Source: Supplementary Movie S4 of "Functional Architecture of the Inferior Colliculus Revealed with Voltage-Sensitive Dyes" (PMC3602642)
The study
The authors stain living rodent brain slices of the inferior colliculus (IC), an auditory midbrain centre, with a voltage-sensitive dye, shock its input tract, the lateral lemniscus (LL), and map activity within and across sound-frequency layers (laminae).

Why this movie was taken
It shows a 150 µm laminar slice, cut to keep connections within one lamina, given a single LL shock. The species is probably mouse (Figure 10 shows a P19 mouse slice). The dye NK3630 changes light absorbance with membrane voltage; a 464-element photodiode array recorded it, for this series through a 20× objective (detectors about 37 µm apart in the tissue). The large panel is the pseudocolour map of part of the central nucleus; the top bar runs from violet/blue (low) to red (high, depolarised). White and gray brick outlines mark detector groups whose traces appear below (scale 60 ms); the red mark there appears to show the current time. The camera took one frame per about 0.6 ms; movie frame spacing and anatomical orientation are not labelled.

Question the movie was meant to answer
How is activity distributed in space and time within a lamina after one shock to its input?

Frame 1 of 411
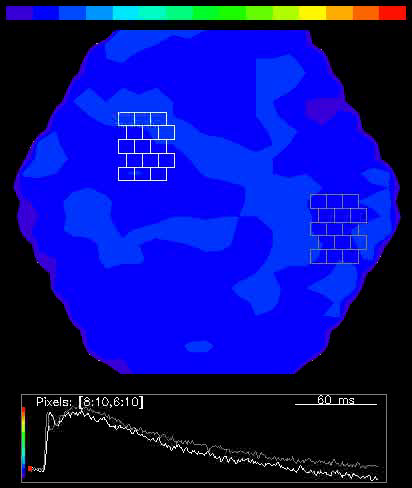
The tissue is one frequency lamina of the central nucleus of the inferior colliculus, kept alive in a slice. From other work, disc-shaped neurons lie with their dendrites along the lamina, stellate cells reach across laminae, and roughly a quarter of the neurons are GABAergic. Lateral lemniscus axons bring excitatory, mainly glutamatergic input from brainstem auditory nuclei, along with GABAergic and glycinergic inhibition, and local axon collaterals link neurons within the lamina. A single shock will fire many of these fibres almost synchronously, asking whether the lamina responds evenly and how long it stays depolarised. NK3630 reports the summed voltage of all stained membrane under each detector, mostly dendrites and axons, so it cannot by itself separate spikes from synaptic potentials or one cell type from another.

The lamina is now at rest: the time marker sits on the flat baseline, roughly 10 ms before the traces rise, and nearly the whole map lies within neighbouring low steps of the scale. The faint patches differ by about one step, so they are probably recording noise rather than organised activity. The traces, already drawn in full, show what both sites will do: a steep rise, a brief dip, a second broader peak, then decay lasting over 200 ms.

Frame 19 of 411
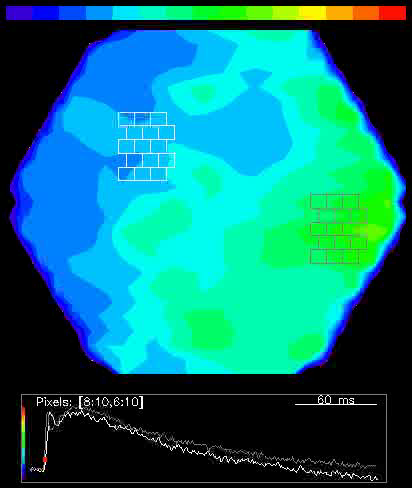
The shock's volley has reached the lamina, and its membranes are depolarising from one side toward the other. The tissue stayed at baseline, flickering by a step or so, until a sharp rise within the last roughly 2 ms. The region around the gray detectors is already near mid-scale, while the white group, roughly 0.5 mm away, is only a few steps above rest.

Both traces later reach similar heights, so this gradient mainly reflects arrival time rather than missing input on the late side. The lemniscal fibres therefore probably enter near the gray group. Crossing the field in a millisecond or two suits axon conduction better than a slow relay from neuron to neuron. The signal probably combines fibre spikes with the first glutamatergic EPSPs on dendrites, which the dye cannot separate.

The front is uneven: small patches lead and a pocket between the two groups lags, perhaps reflecting differences in fibre density or in axons cut by slicing.

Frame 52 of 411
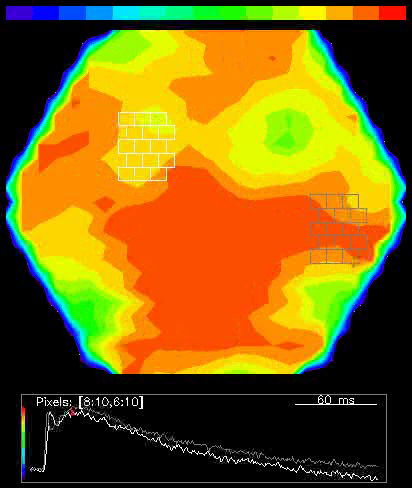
The lamina has passed through a fast first response and a partial repolarisation, and is now in a second, slower depolarisation. Within about 4 ms of the last note the volley had depolarised nearly the whole field. The gray site was by then already dipping, while the white site dipped some 3–6 ms later, so the dip follows the order of arrival. It probably combines the end of fibre spikes and early EPSPs with GABAergic or glycinergic inhibition.

Membranes never returned to rest, but the dip was very uneven. The gray site lost about a quarter of its first rise and the white site less. A pocket beside the gray group, which at first depolarised about as strongly as both sites, lost about 45%, and a flank across the core about half. Staining scales a signal but not the fraction lost, so these two regions probably have stronger early inhibition or briefer excitation.

The second phase then rebuilt everywhere over roughly 10 ms, the gray group recovering before the white, with the core at the top of the display. This suits NMDA-receptor currents, which many IC neurons can carry at rest (PMC10168349), recurrent excitation through local collaterals (PMC10245754), or both; the map cannot separate them.

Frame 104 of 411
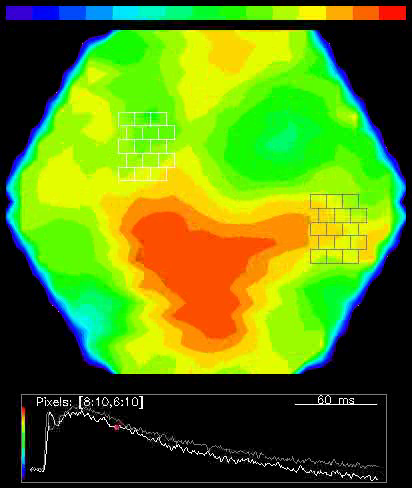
The lamina passed the crest of its second depolarisation within about 5 ms of the last note and is now repolarising slowly but unevenly. By about 54 ms after onset, the white and gray sites have each lost roughly a fifth to a quarter of their peak rise. The pocket beside the gray group and the flank across the core have fallen faster, losing about three steps against one to two at the two sites. These are the regions that dipped most after the volley, so the same stronger inhibition or briefer excitation probably shortens their slow phase too.

The white site was depolarised later yet declines about 5 ms ahead of the gray, so recovery does not simply replay arrival order. A core some 0.3 mm across is still pinned at the highest step the display uses, which hides any early fall there. Its drive may outlast the volley through NMDA-receptor currents or recurrent excitation, or it may simply have started higher.

This slow decay outlasts single spikes and fast AMPA EPSPs. Glia depolarised by released potassium may contribute too.

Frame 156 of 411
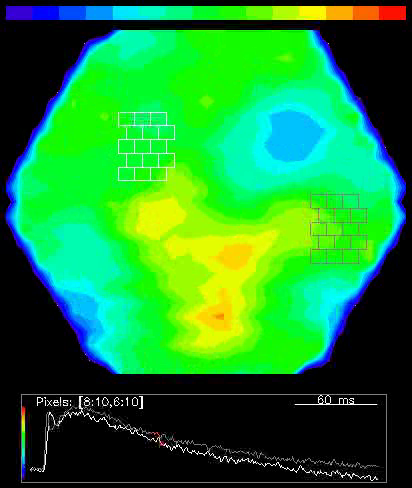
The lamina keeps repolarising as a whole over these roughly 32 ms, and I see no second wave or rebound. Most regions lose about three steps, so the map keeps its layout; the core's outline mainly shrinks because a broad peak is sinking, not because a recovery front moves inward. The core has now dropped off the display ceiling and can be followed.

About 87 ms after onset, the white trace has lost over half its peak rise and the gray somewhat less. The widening gap fits longer-lasting excitation or weaker late inhibition on the gray side. A smooth decline suggests synaptic drive is fading, probably as NMDA-receptor currents close and recurrent firing dwindles, though slow potassium clearance around glia would look similar.

The low pocket and the flank across the core remain two to three steps above rest, keeping only about a third of their peak rise, while the core keeps over two-thirds. Uneven staining cannot change how fast a fraction decays, so the slow phase is probably truly shorter in the pocket and flank, through stronger inhibition or less NMDA-receptor or recurrent drive, unless baseline drift differs across the field.

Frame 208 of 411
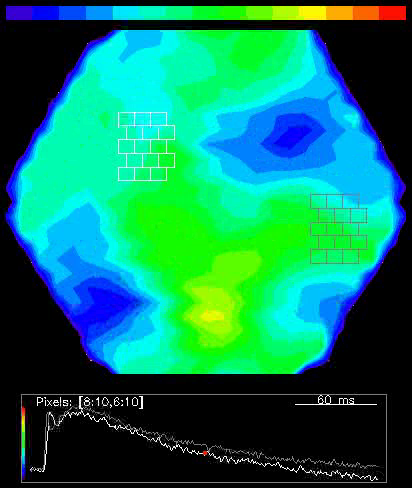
The lamina is still repolarising, but more slowly. In about 32 ms both sites lose roughly two steps. At about 119 ms after onset, the white site keeps a bit under a third of its peak rise and the gray site a little over a third. A slowing decline with no new wave suggests a fading tail rather than renewed firing, probably the last NMDA-receptor current plus potassium clearance by glia; the map cannot weigh them.

The sustained core has become a branched band with its strongest spot at one end, under 0.2 mm across. The band's lobe toward the white group has weakened but still stands about three steps above that site. The band keeps roughly 60% of its peak rise, nearly twice the fraction at either recording site, so excitation there probably decays more slowly rather than merely starting larger, though the display ceiling hid its true peak.

The centre of the low pocket and the middle of the flank have just reached their resting step, the first tissue to do so, while the pocket's surroundings remain above rest. Nothing is clearly below rest yet, so there is no sign here of an undershoot.

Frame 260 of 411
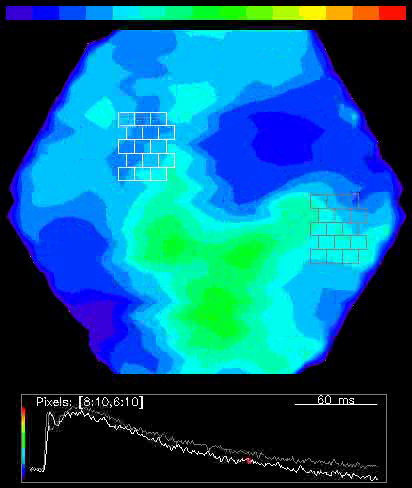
The lamina is in the late tail of its response, still repolarising without a new wave. About 152 ms after onset, the white site keeps roughly 15% of its peak rise and the gray site about a quarter. This suggests that whatever sustained the plateau, probably NMDA-receptor current with some potassium-loaded glia, is nearly spent at the white site but less so at the gray.

The most depolarised tissue is a branched band with arms toward both detector groups. Its strongest spot, its middle and its white-side lobe each lost about two to three steps, so they share one time course. The band still holds over a third of its second-peak rise. Slower NMDA-receptor current, recurrent firing or weaker inhibition could hold it; staining alone would not.

The low pocket has widened and its centre is at rest. The opposite flank is about a step below rest at its edge, the first tissue to undershoot. Slow inhibition or afterhyperpolarisation could do this, but baseline drift remains equally plausible. Rest lies only about one step above the bottom of the scale, so the map cannot show how deep any undershoot goes.

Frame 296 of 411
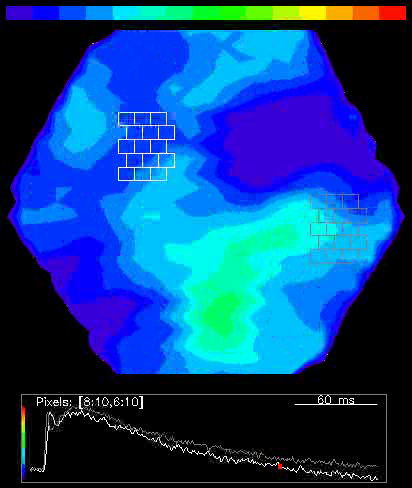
The lamina has almost finished repolarising, but unevenly: at about 175 ms after onset, roughly 22 ms after the last note, the white site is within about a step of rest, while the gray site still holds about a sixth of its peak rise.

The white-side lobe, the middle of the band and the strongest spot each lost roughly one step beneath frame-to-frame flicker of a third to half a step. All parts of the band hold more of their second-peak rise than the white site does, with the spot and the arm toward the gray group highest at about 30%. Excitation there probably outlasts that elsewhere, through slower NMDA-receptor current, persistent local firing or weaker late inhibition, with potassium-loaded glia as an alternative.

The tissue at or below the resting step in and around the pocket has widened steadily. The pocket's centre has just begun to touch the lowest step, below rest, but it flips back within a frame or two. Here and in the opposite flank the drop is only one step, so slow inhibition, afterhyperpolarisation and baseline drift all remain possible.

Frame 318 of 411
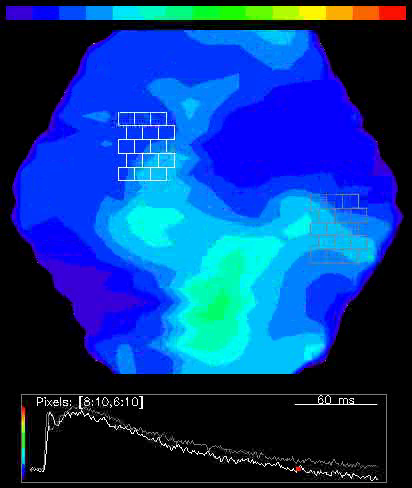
The lamina barely changed over these roughly 14 ms, and is now about 188 ms after onset. At the white site membranes are close to their pre-shock level, while the gray site still holds about an eighth of its peak rise, so the slow tail is ending at different times across one lamina.

The branched band keeps its layout and has faded by half a step or less. Its white-side lobe and strongest spot rise and fall by up to about a step between frames, so their heights in any one frame say little; the steady gap between the two traces is the better evidence for uneven recovery.

The low pocket flipped on and off the lowest step early in this interval, then stayed there for several milliseconds. It is up one step at this moment as the whole field rises slightly, which looks like a momentary common fluctuation rather than renewed depolarisation. The opposite flank also keeps a fluctuating patch below rest. Slow inhibition, afterhyperpolarisation and baseline drift remain inseparable.

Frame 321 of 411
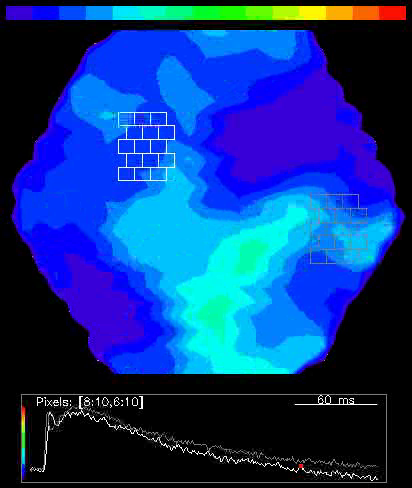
The lamina did not measurably change in this interval of roughly 2 ms, and it is still in its slow tail. The pocket beside the gray group has returned to the lowest step after lifting for about a millisecond, the white-side lobe has lost about one step and the strongest spot about one. Changes this size have come and gone throughout the tail, and the whole field rose and fell slightly together, so they probably reflect recording noise near step boundaries rather than new inhibition or sudden repolarisation. Small spontaneous synaptic events cannot be excluded from a single sweep.

The branched band remains the most depolarised tissue, and its peak is now shared between the old spot and a second patch toward the gray group, which has run at nearly the same level throughout the tail. The traces, averaged over several detectors, still show the gray site above the white, so they remain the better evidence for uneven recovery.

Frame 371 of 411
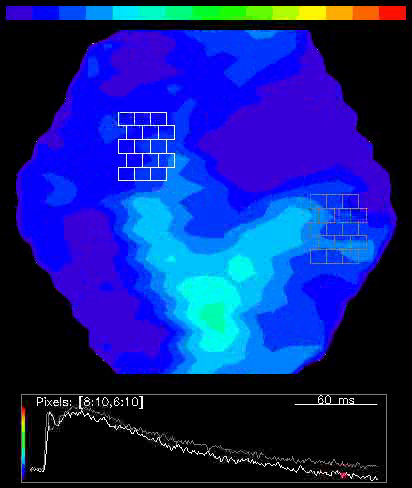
The lamina is finishing its slow repolarisation, and part of it has gone below its starting level. At about 221 ms after onset, roughly 31 ms after the last note, the white trace is below its pre-shock baseline by a little under a tenth of its peak rise, while the gray site still holds a little over a twentieth. On the map the white group averages its resting step: detectors beside the band's lobe remain slightly above rest and those farther away lie slightly below, so its undershoot is slight and local. Slow GABA-B inhibition or calcium-activated potassium afterhyperpolarisation could last this long, but dye bleaching or other drift could produce the same slope, and only an unstimulated sweep would separate them.

The branched band keeps its two arms. The white-side lobe lost about one step and the spot and gray-side arm about half a step, so the gray side holds its residual depolarisation best, probably through lingering excitation or potassium-loaded glia.

The pocket beside the gray group now stays at the lowest step throughout, and the opposite flank, after briefly rising, joins it there. Together such tissue covers over a quarter of the field. The scale ends at that step, so deeper sinking would be hidden.

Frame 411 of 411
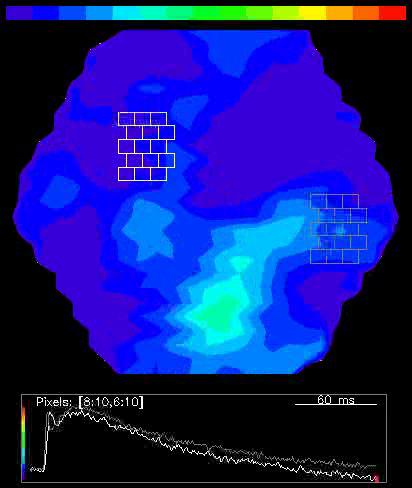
The lamina's response is ending with its sites in different states, about 247 ms after onset and 25 ms after the last note. Gray-site membranes have almost recovered, holding roughly 5% of their peak rise, while the white trace has sunk about 15% below its baseline. On the map the white group stayed mostly at its resting step until this last frame, so that undershoot is less certain than the trace suggests. The strongest spot has not measurably faded and still stands two to three steps above rest. A drift equal everywhere cannot explain this spread, though uneven bleaching could add to it. Slow excitation or potassium-loaded glia probably persist in the band, with late inhibition or afterhyperpolarisation possible around it.

The white-side lobe fell, recovered and fell again, so its final dip is flicker. The pocket's area on the lowest step is somewhat wider, while the flank's has stopped growing.

Overall, one lemniscal shock depolarised nearly the whole lamina within milliseconds, but recovery was slow and uneven, without rebound. The pocket and flank that repolarised most after the volley also recovered first and ended lowest, and the band recovered last. Uneven staining cannot by itself produce these different time courses, though the movie cannot show which circuit difference does.

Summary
One lateral lemniscus shock drives a near-synchronous fibre volley into the lamina, where synapses and probably local collaterals prolong it; NK3630 sums voltage over all stained membranes. After about 10 ms at rest (frame 1), depolarisation swept from the gray site toward the white site in about 1–2 ms (frame 19), consistent with axon conduction and the first EPSPs. A dip followed in arrival order, slight at the white site but removing 40–60% of the first rise in a pocket beside the gray group and a flank across the core. A second, broader depolarisation peaked about 25 ms after onset (frame 52). By 54 ms (frame 104) a central core was still at the display ceiling while the pocket and flank repolarised fastest.

Decay then slowed without a rebound. By 152 ms (frame 260) a branched band remained, and by 188 ms (frame 318) the white site was near baseline. At 247 ms (frame 411) one spot was still two to three steps up, the gray site was nearly recovered and the white trace lay below baseline. Lingering NMDA-receptor current, recurrent firing and potassium-loaded glia could sustain the plateau, but no drug or unstimulated control separates them.

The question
The movie answers this partly. Activity is widespread: nearly the whole imaged lamina depolarises within milliseconds, with a directional arrival (frame 19). It has two phases, a fast peak and a slower, broader one (traces, frame 52). Duration is uneven: the pocket and flank are back at rest by about 120 ms (frame 208), the white site by about 190 ms (frame 318), and the band not within the recording (frame 411). Timing and pattern are clear for this sweep. Amplitudes are not, because uneven staining scales them, the core is clipped at the top and rest lies about one step above the bottom of the scale. The movie has one slice, one shock and no labelled orientation, so it cannot show the mechanism or whether the layout is typical.

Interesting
First, the pocket and flank depolarised early, then lost the largest fraction in the dip, decayed fastest and ended below rest. A fraction lost does not depend on staining, so stronger local inhibition, or less NMDA-receptor and recurrent drive, is likely, with moderate confidence. In the same study's transverse slices, responses to each shock lasted much longer with GABA-A receptors blocked (Movie S3) than in normal solution (Movie S2), so inhibition can shorten activity here, though not necessarily in this plane. Block GABA-A and glycine receptors in this slice and see whether the pocket fills in.

Second, the last spot keeps about a quarter of its frame 156 height at the end, when nothing was clipped, against about a tenth at the gray site and none at the white. Staining alone is a poor explanation, with moderate confidence; locally prolonged excitation or uneven drift could cause it. Test with unstimulated sweeps, then NMDA-receptor block.

Third, the white trace ends about 15% below baseline, but the map shows that group mostly at its resting step, so confidence in an undershoot there is low. The pocket and flank undershoot by at least one step. Slow GABA-B inhibition or afterhyperpolarisation is possible, but bleaching could look similar. Subtract unstimulated sweeps, block GABA-B receptors or calcium-activated potassium channels, and patch neurons there.

